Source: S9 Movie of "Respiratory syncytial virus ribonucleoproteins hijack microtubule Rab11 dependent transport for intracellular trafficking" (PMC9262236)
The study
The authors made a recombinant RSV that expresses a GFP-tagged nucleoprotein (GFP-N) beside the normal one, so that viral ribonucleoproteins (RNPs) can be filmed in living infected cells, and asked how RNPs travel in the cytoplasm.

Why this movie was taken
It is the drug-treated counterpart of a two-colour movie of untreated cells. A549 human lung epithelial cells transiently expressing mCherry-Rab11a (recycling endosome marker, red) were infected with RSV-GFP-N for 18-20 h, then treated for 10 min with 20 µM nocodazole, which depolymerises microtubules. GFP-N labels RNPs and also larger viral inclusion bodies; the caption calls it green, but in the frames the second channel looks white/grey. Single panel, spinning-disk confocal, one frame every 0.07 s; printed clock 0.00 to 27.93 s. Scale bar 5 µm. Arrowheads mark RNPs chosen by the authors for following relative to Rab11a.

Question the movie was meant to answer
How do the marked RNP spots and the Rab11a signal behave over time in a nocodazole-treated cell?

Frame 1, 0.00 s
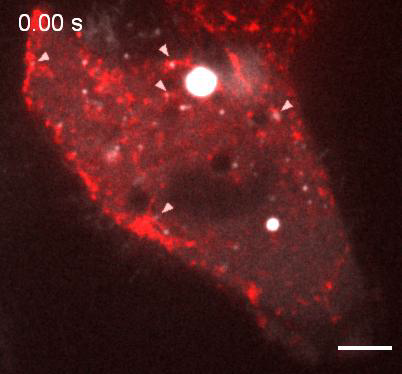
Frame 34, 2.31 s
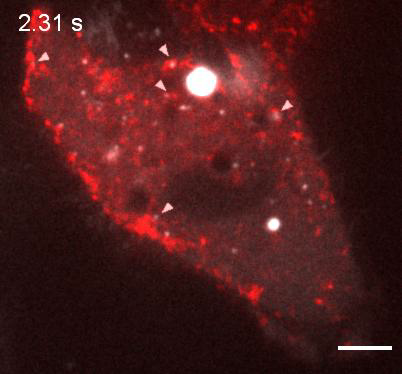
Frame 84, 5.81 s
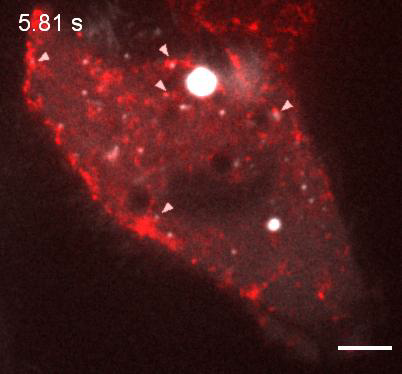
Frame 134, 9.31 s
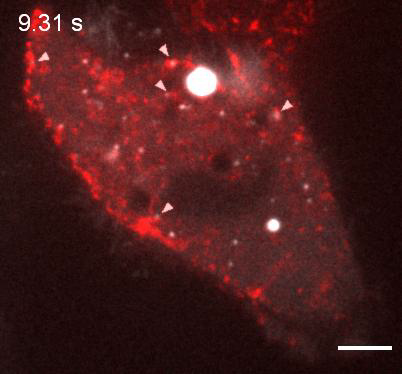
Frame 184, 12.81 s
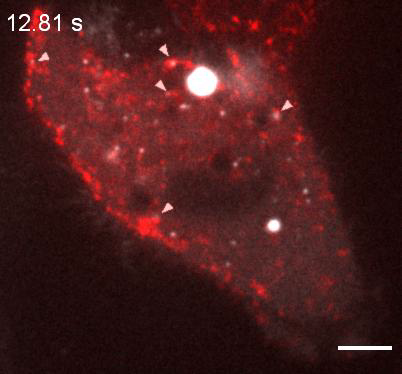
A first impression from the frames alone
A diffuse mixed GFP-N and Rab11a cluster, with a compact RNP-like spot becoming distinct at its edge. Seen: a patch of roughly 1-1.5 µm carries both signals throughout, is irregular unlike the round bright inclusion bodies, and is larger than RNP spots. By about 21-25 s the patch looks weaker and a compact GFP-N spot stands out at its edge. No note describes it. Known: influenza virus RNPs gather with Rab11a membranes in condensed cytoplasmic clusters. Inference: this could be an RSV RNP-Rab11a cluster, a staging site that persists without microtubules, with one RNP separating from it. A structure out of focus, a lysosome or autophagosome, or chance crowding could look alike.

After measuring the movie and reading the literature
Fuzzy viral patch with a fixed neighbouring spot
In one nocodazole-treated cell, a fuzzy patch of RSV nucleoprotein slowly dims while a spot beside it brightens, but the spot is there from the first frame and stays about 0.8 µm away, so nothing is seen leaving the patch, and what the patch is remains untested.

RSV packages its genome in nucleoprotein, and some of the resulting RNPs travel with Rab11a recycling endosomes. The first reader suspected a mixed GFP-N/Rab11a staging cluster with one RNP separating from it. This concerns one patch and one spot in one cell.

The tests that would identify the patch (z-stacks, raw channels, viral RNA and organelle markers) cannot be run. The focus test that could be run came out against my first explanation.

Seen: the patch is real in GFP, about 1.1 by 0.9 µm, and lasts all 28 s. It dims from 81 to 58 while its neighbour brightens from 69 to 92, and the dip between them deepens late. GFP bleaching is not the cause.

Separation is not seen. The spot is present in frame 1 and stays 0.79 ± 0.04 µm from the patch centre in 80 of 80 fitted windows on average, with a trend of 0.02 µm. Spot gain is far below patch loss, and detrended fluctuations are uncorrelated.

Rab11a content is weaker than it looks. White GFP overlay supplies about three quarters of the early red contrast. The remainder ranks at the 92nd to 95th percentile of cytoplasmic positions, does not register with GFP beyond chance, and is matched by haze beside an inclusion body. It still exceeds three GFP-only RNPs, so bleed-through alone is unlikely.

The cause of the brightness change is untested. Whole-field focus drift is unlikely: the large inclusion body's edge is steady, and none of 20 bright RNPs brightens by 15%. The spot's width does not end narrower. Local height or shape changes remain my best reading, at about even odds: the patch widens as it dims, and 3 of 20 RNPs dim strongly.

Untreated S8 contains a larger structure with both signals, so such structures are not unique to nocodazole. Two S8 events, judged by eye, suggest that bodies can appear as pink blurs. S4 and S7 lack a Rab11a channel.

The paper uses S9 only for lost mobility. Fig 4 shows nocodazole tracks without Rab11a; Fig 5a and S4 Fig show perinuclear mixed regions. The nearest paper opened, on Sendai virus, reports dots leaving vRNP accumulations, Rab11a co-movement and nocodazole arrest. What is left here is one unidentified, stationary patch: low interest.

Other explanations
1. True RNP-Rab11a cluster that persists without microtubules, about 20%. For: real GFP patch, small red excess absent on 3 GFP-only RNPs. Against: red rank 92nd-95th percentile, registration not beyond chance, similar excess in inclusion-body haze. Persistence tested only for 28 s in one cell.
2. RNP leaving the patch, under 3%. Against: present at frame 1, constant distance, spot gain about +450 integrated units against patch loss about -1250, detrended r 0.01. The raw anticorrelation (Spearman -0.52) is the only point for it and is a shared slow trend.
3. Local material loss, exchange or internal rearrangement of the patch without motion of the spot, about 15%. For: fitted integral falls 13%, no global focus change. Untested.
4. Golgi/TGN or endosomal-sorting membrane carrying N, about 10%. For: N near giantin and TGN46 and in SNX2 aggregates. No marker here.
5. Lysosome or autophagosome, about 5%: no marker.
6. GFP bleaching or bleed-through alone, under 5%: against, stable GFP cytoplasm, GFP-only RNPs.
7. Whole-field focus drift, under 10%: against, large inclusion body and 20 RNPs.
Explanations of identity (1, 4, 5) and of dynamics (2, 3, 6, 7) overlap, so figures do not sum to 100.

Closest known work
Nearest opened: PMC2881874 (Sendai virus, passages). GFP-L vRNPs colocalise and move with Rab11a, dots leave and join larger accumulations, and nocodazole stops motion. Differs: virus, and real departures there; none here.
PMC9262236 (source, opened): RNP-Rab11a association and perinuclear mixed regions; not this patch.
PMC10695400 (influenza, opened, passages): Rab11a/vRNP inclusions become larger and little mobile after 2 h nocodazole. Differs: virus, drug time.
PMC12013085 (HPIV3, RSV, influenza, opened, passages): disturbed RAB11A-FIP2 gives vRNP aggregates, shown for HPIV3 in those passages.
PMC7527724 (RSV, opened, passages): N near Golgi/TGN markers and in SNX2 aggregates.
PMC6456594, PMC5601476: search openings only.
Left as new: at most, one unidentified GFP-N patch that stays in place for 28 s in one nocodazole-treated RSV cell.

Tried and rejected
Separation (distance constant); GFP transfer from patch to spot (integrals do not balance, detrended r 0.01); GFP bleaching; strong Rab11a enrichment; fine registration of the signals; bleed-through alone; red clipping; repeated frames. My first explanation, whole-field z-drift, was tested and rejected, so 'artefact of focus' was withdrawn as a verdict. The all-object tracking (62 tracked, 19 lost) includes many faint fits at parameter limits and jumped tracks, and may include clock or arrowhead remnants, so only the 20 with amplitude 40 or more are used. The S8 'right patch' track before frame 300 jumped to a neighbour; by fixed boxes its red is below local background early (75.5 against 104.1) and above it only later (81.4 against 59.4). Whole-object segmentation in S8 merges it with the adjacent body and was not used for it.

